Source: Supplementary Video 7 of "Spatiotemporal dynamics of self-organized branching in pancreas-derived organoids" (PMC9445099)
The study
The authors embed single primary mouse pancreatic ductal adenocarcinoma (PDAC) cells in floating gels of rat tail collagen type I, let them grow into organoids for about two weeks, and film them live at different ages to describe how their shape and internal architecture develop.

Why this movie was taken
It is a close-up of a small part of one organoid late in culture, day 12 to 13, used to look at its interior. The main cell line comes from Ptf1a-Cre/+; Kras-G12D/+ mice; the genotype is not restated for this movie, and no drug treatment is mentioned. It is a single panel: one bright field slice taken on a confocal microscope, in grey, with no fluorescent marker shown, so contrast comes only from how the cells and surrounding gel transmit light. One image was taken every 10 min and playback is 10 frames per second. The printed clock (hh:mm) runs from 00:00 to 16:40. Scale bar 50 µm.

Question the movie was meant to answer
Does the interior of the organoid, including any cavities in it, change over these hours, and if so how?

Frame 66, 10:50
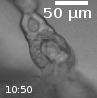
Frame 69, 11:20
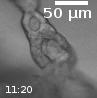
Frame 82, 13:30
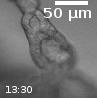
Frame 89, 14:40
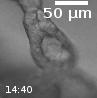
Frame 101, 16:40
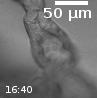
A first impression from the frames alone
A short-lived, straight, parallel-sided pale track joins the collapsing upper compartment to the corner of the main cavity. Seen: at 13:20-13:40 a narrow pale streak with dark edges, roughly 3 µm wide and 20-25 µm long, runs along the branch axis. It starts just below the side of the upper compartment and ends near the main cavity's upper corner, and by 14:10 only granular texture remains there. It appears as the compartment becomes peaked and as the cavity's corner is squared. The earlier notes report no visible connection and do not describe this track. Established: microlumens can exchange fluid along PDAC organoid branches (PMC11269295). Inference: it could be a transient canal or opened lateral cell seam that drains one compartment into the other. A thin cell sliding along the wall, or video compression turning a cell edge into parallel stripes, could look the same. From the rough outlines, the upper compartment could add only about 1-2 µm to the cavity's width, so the widening cannot decide between these.

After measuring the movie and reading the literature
Pale streak beside collapsing cavity, no canal shown
A thin pale line that seems to join two cavities in a tumour organoid is best read, in its clear upper half, as the bright edge of the shrinking cavity's wall; the main cavity's wall shows no opening in this slice.

Late in culture, this branch of a pancreatic tumour organoid holds a large cavity and, above it, a small compartment that shrinks in the last hours. The first reader saw a straight pale track joining the two as the small one began to collapse and suggested a drain. Whether fluid passed cannot be tested here: there is no dye, no membrane label, one slice, and ten minutes between images.

A pale line is there. At 13:40 it runs about 26 µm and stands about ten times above the estimated rounding of the video's compression; a control without a line makes none. Its timing differs from the description. It is not continuous at 13:20 or 13:30, is sharpest at 13:40, and remains faintly continuous to at least 14:30. Its crisp lower end at 13:40 stops at the edge of one compression block, and pale texture in the lower half is as strong before and after.

The clear upper half belongs to the wall. In 8 of 8 frames it lies 1.74 pixels (SD 0.11) outside the small compartment's dark wall and moves in with it. At the other end, the main cavity's wall stays dark at all 12 angles in 10 of 10 frames. A gap of one to two pixels, drawn in and recompressed, would have shown. The upper end of the line lies outside the compartment. Pale streaks of similar strength are common in this movie and in 9 of 9 sampled frames of Video 6.

Some results go against the wall reading. The line extends beyond the visible wall, it becomes continuous as narrowing begins, and the compartment's other wall has no clean bright flank. A thin cell or cell border therefore remains a fair rival. A drain out of plane, below a pixel or between frames is not excluded, but no opening is seen.

The collapse itself is real: the compartment narrows from about 13.6 to 4.5 µm between 13:30 and 14:30. The authors already present it. Fig. 3e shows this branch at what looks like this moment, with an arrow between the two cavities and a caption saying they resolve into one; the text calls it coalescence. Later work in the same organoids describes fluid passing along fault lines with microlumens that swell and deflate. What is left as new is a faint line without demonstrated meaning.

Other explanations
(a) Thin cell or cell-cell border stretched along the wall: about 20%. For: weak continuity in frames 83-88 beyond the wall. Against: nothing decisive; not separable from a wall flank at 1.5 µm/px without a membrane label.
(b) Opened lateral seam draining one compartment into the other: about 6%. For: it becomes continuous as narrowing begins; fluid moving along a fault line with deflating microlumens is reported in this system. Against: upper end outside the compartment wall; cavity wall unopened in 10 of 10 frames with a gap control that works; stripe follows the wall. An opening out of plane, under about 1 px, or between frames is not excluded.
(c) Compression alone: about 2%. Against: about 10 rounding SDs, survives removal of doubtful terms, line-free control fails to make it. It explains only the crisp lower end.
(d) Focus or z drift: about 2% alone; could alter fringes; not testable in one slice.

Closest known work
Nearest: PMC11269295 (opened, text only; its figures and videos not seen). Same PDAC organoids: fluid moves along a central fault line, separating cells and making transient microlumens that grow then deflate (Fig. 2H, I, Video S4). Differs: 67 min interval in Video S4, central line rather than outer wall. PMC9445099 (source, opened): this event reported as microlumen fusion. PMC12238380 (opened): in MDCK cysts one lumen's index rises while its neighbour's falls before fusion, and junctions between them break; other cells, fluorescent markers. PMC8445475 and PMC10656516 (abstracts in search results only): fluid exchange between microlumens and hydraulic opening of contacts, theory and vesicles. Left as new: only the faint line itself, which has no demonstrated biological meaning.

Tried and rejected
My first draft said the full line was continuous in one frame only; a five-part continuity test refuted this and the claim is withdrawn. A first streak search with 10° steps missed the known streak and was replaced by one with 3° steps (6° in Video 6), which finds it. A window search locked on to the outer wall in some frames. The compartment-width measure fails at frame 96. The idea of compression alone was tested and rejected. Volume balance was not attempted: one slice cannot give it.

